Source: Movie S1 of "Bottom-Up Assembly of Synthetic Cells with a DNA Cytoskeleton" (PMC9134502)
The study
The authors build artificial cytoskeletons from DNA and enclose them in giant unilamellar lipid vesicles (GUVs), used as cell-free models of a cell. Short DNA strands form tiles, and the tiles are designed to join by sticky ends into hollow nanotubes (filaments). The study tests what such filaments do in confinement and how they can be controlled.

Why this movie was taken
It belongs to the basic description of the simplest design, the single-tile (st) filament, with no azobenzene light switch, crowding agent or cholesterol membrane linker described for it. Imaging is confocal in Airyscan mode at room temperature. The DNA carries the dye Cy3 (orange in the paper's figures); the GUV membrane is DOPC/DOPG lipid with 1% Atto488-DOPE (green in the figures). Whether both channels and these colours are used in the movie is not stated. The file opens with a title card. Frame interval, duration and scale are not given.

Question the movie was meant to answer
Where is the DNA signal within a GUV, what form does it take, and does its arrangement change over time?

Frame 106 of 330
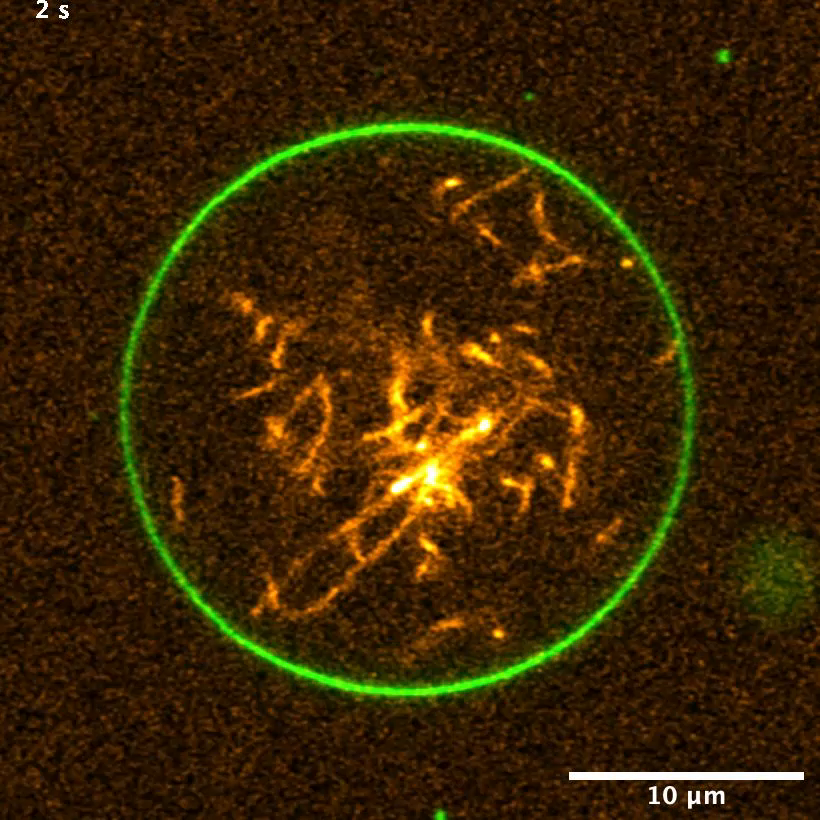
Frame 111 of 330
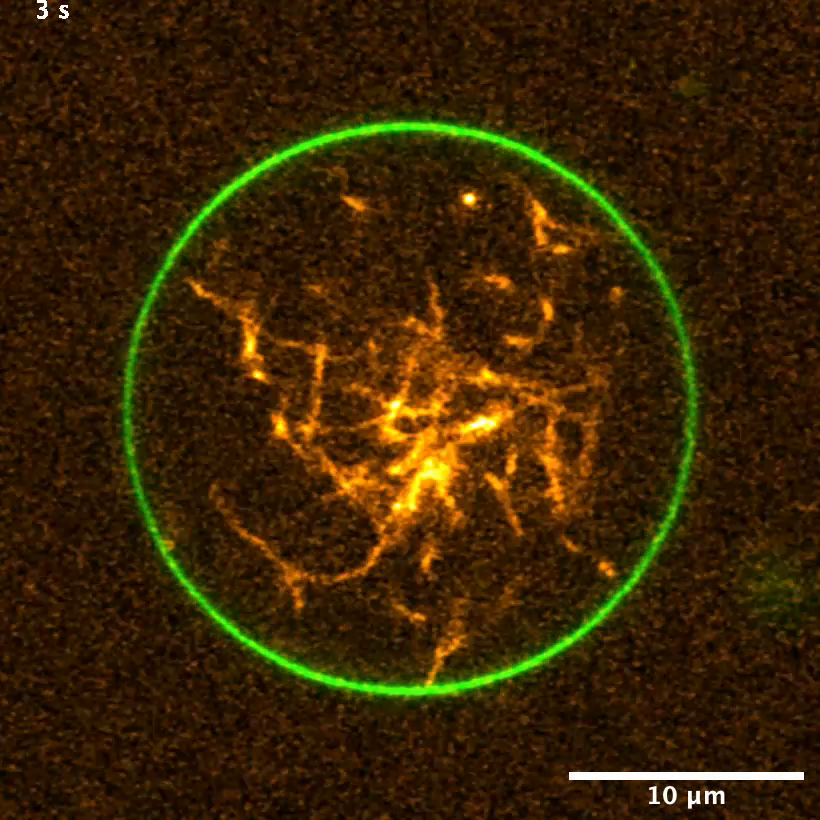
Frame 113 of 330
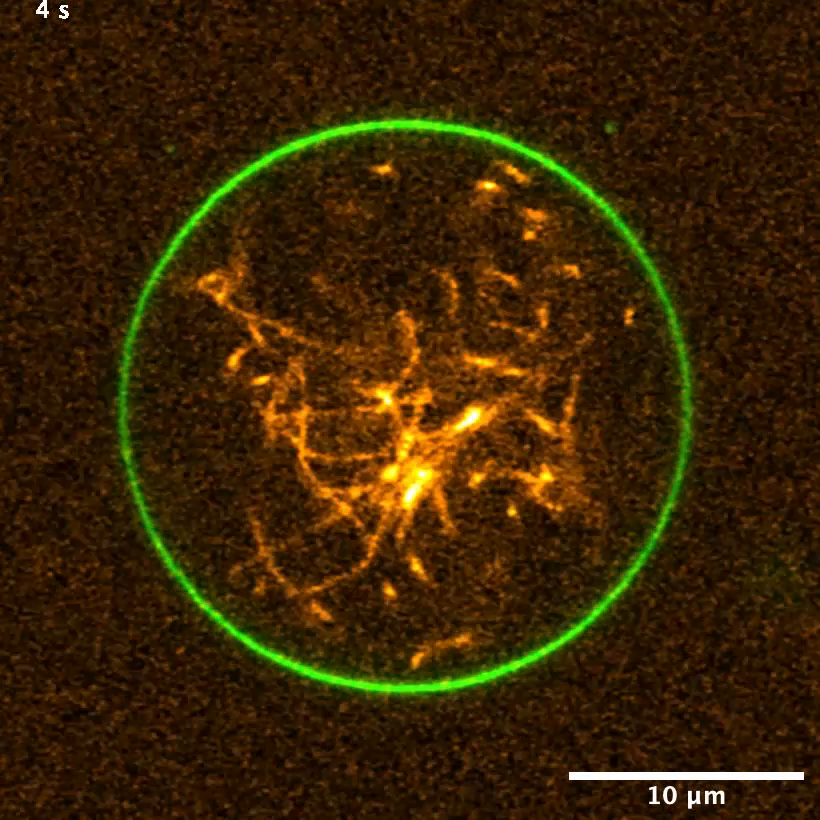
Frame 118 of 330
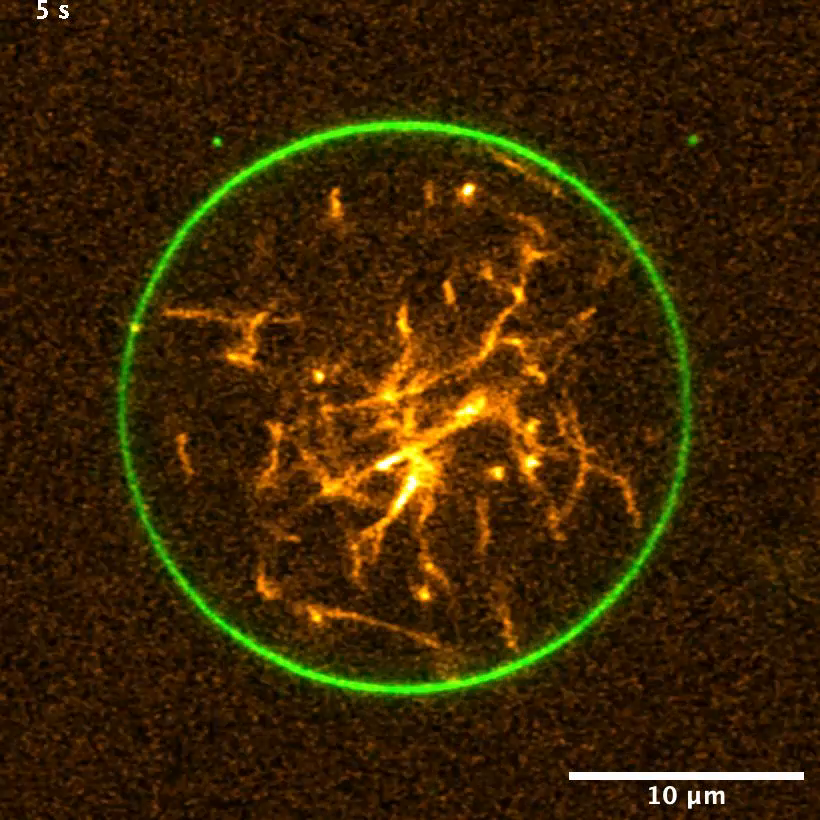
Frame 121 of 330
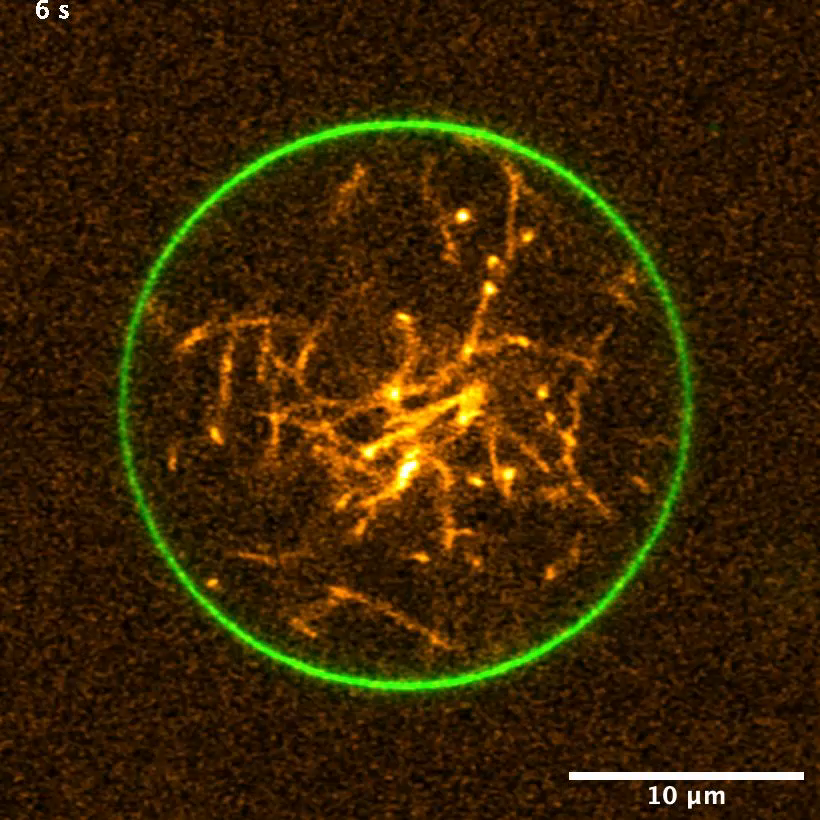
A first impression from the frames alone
A second bright node beside the hub seems to last the whole recording. Seen: nearly every sampled frame from 1 to 17 s has a bright Cy3 spot at about the same distance and direction from the hub. It is the tip of a straight bar (106, 110, 111, 113), of a rod or arch (124, 130, 165), or a separate spot (139, 148). Read by eye against the scale bar, it stays within roughly 1 µm in the vesicle, while the strands joining it to the hub change every second. It is least clear at frame 134. My notes described these bundles as reversible alignments. This recurrence suggests instead that the hub has a stable internal part, with only its fine strands rearranging. Inference: it could be a bundle end, a second crosslinked knot, or filaments passing steeply through the section and so seen end-on. A free micrometre-sized piece should diffuse several micrometres in 17 s, so it is probably held by the network.

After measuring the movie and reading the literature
DNA filament tangle keeps a lasting second bright spot
In one vesicle, a tangle of DNA filaments keeps a second bright spot about 3.5 micrometres from its centre in 59 of 60 images over 17 seconds while the fine filaments around it keep moving, but the film cannot show whether the same filaments stay there or what holds them.

What is missing comes first: there is no z-stack, photobleaching or magnesium series for this kind of recording, and the one comparable second vesicle, S7, does not show the effect. So the finding rests on one vesicle and 17 seconds, and its cause is untested.

The first reader saw a second bright spot up and right of the hub of a DNA nanotube tangle. It is there. After removing duplicates and aligning 60 raw frames to the membrane, the time average keeps a second peak 3.4-3.5 µm from the hub. None of 1000 averages made by rotating frames about the hub reached it, even in 15-frame blocks, although that strictest null came close. A local maximum lies at the place in 59 of 60 frames, and it is the brightest of twelve directions in 40 of 60.

Several measurements limit the claim. Another arm is nearly as persistent. A wider search window loosens the result to 80% of frames within 1 µm. The spot changes shape, jumps more than 0.8 µm in 9 of 59 intervals and forgets its position by about two seconds; the fine pattern there is mostly forgotten within about three seconds. Yet position is continuous from frame to frame: the one-frame displacement is half that of shuffled frames. Hub and node do not move together, which argues against a rigid core.

So the place lasts, but the filaments in it may not. The likeliest reading is a partly arrested, soft tangle, held by magnesium-mediated attraction or by entanglement. That is inference: the paper shows magnesium clustering for two-tile filaments, not for these in a time-lapse. A slowly relaxing dense region with filaments taking turns is the main rival.

S7 is scattered and forgets its pattern almost within a frame. In-plane rotation, coarser pixels and noise do not explain the difference from S1; out-of-plane tumbling might. Figs S10 and S25b also show more scattered filaments, while Figs 3d, S6, S11 and S24 show clumps or tangles. Arrangements therefore vary between vesicles.

The paper calls these filaments homogeneously distributed, citing this movie, and Fig 1d appears to print frame 120, node included, without comment. Central tangles of DNA nanotubes are already known in shaken droplets, and ion-driven networks in bulk. What is new is only the measured persistence of a satellite place in one tangle.

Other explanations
1) Different filament tips or strands passing in turn through a dense, slowly relaxing part of the network, no discrete knot: about 30%. For: 9/59 jumps >0.8 µm, position memory lost by about 2 s, local pattern correlation 0.14 at 3-6 s. Against: lag-1 MSD half that of shuffled frames, 59/60 presence. Turnover slower than a frame is not excluded.
2) One thick bundle crossing the section steeply, seen end-on: about 8%. For: 20/60 frames roundish. Against: elongated in 40/60. Needs a z-stack, not available.
3) Display, duplicate-frame or registration artefact: <2%. Duplicates removed; vesicle moved 0.8-0.9 µm and the spot moved with it; not present at other azimuths.
4) Chance strands around the hub: not supported (block-rotation null).
Attraction versus pure entanglement cannot be separated here and both sit inside the best explanation.

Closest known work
Nearest opened: PMC9134502 (source): Mg2+ clustering of tt filaments in GUVs, suggested for st-azo; for st it states homogeneous distribution. Nearest outside: PMC8196065 (opened at passages): DNA nanotubes in shaken water-in-oil droplets form 'a tangled mesh in the center of the droplets'; same kind of central tangle, in droplets, and no sub-node persistence found in the passages read.
PMC12532283 (opened at passages): multivalent cations turn DNA nanotubes into networks and bundles; cites asters from crowders and bundles from Mg2+; bulk.
PMC8478941 (opened at passages): crosslinked actin asters in GUVs; needs protein crosslinkers.
PMC12095062 (opened at passages): 20 mM Mg2+ used to bundle RNA nanotubes.
PMC8879693 (search entry only): nanotube reptation differs between entangled and crosslinked actin.
Left as new: only the measured 17 s persistence of a satellite place in one tangle.

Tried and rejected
Rigid core: hub and node motions uncorrelated. Chance alignment: rotation null. Pure independent turn-taking at every frame: shuffled-position test, rejected, though slower turnover remains. Uniqueness of the node: rejected. S7 negative explained by in-plane rotation, resolution or noise: tested and not enough to explain it; out-of-plane tumbling untested. Bleaching or repeated frames as cause: not supported. The reader's 'free piece would diffuse several micrometres' was not calibrated in this movie.

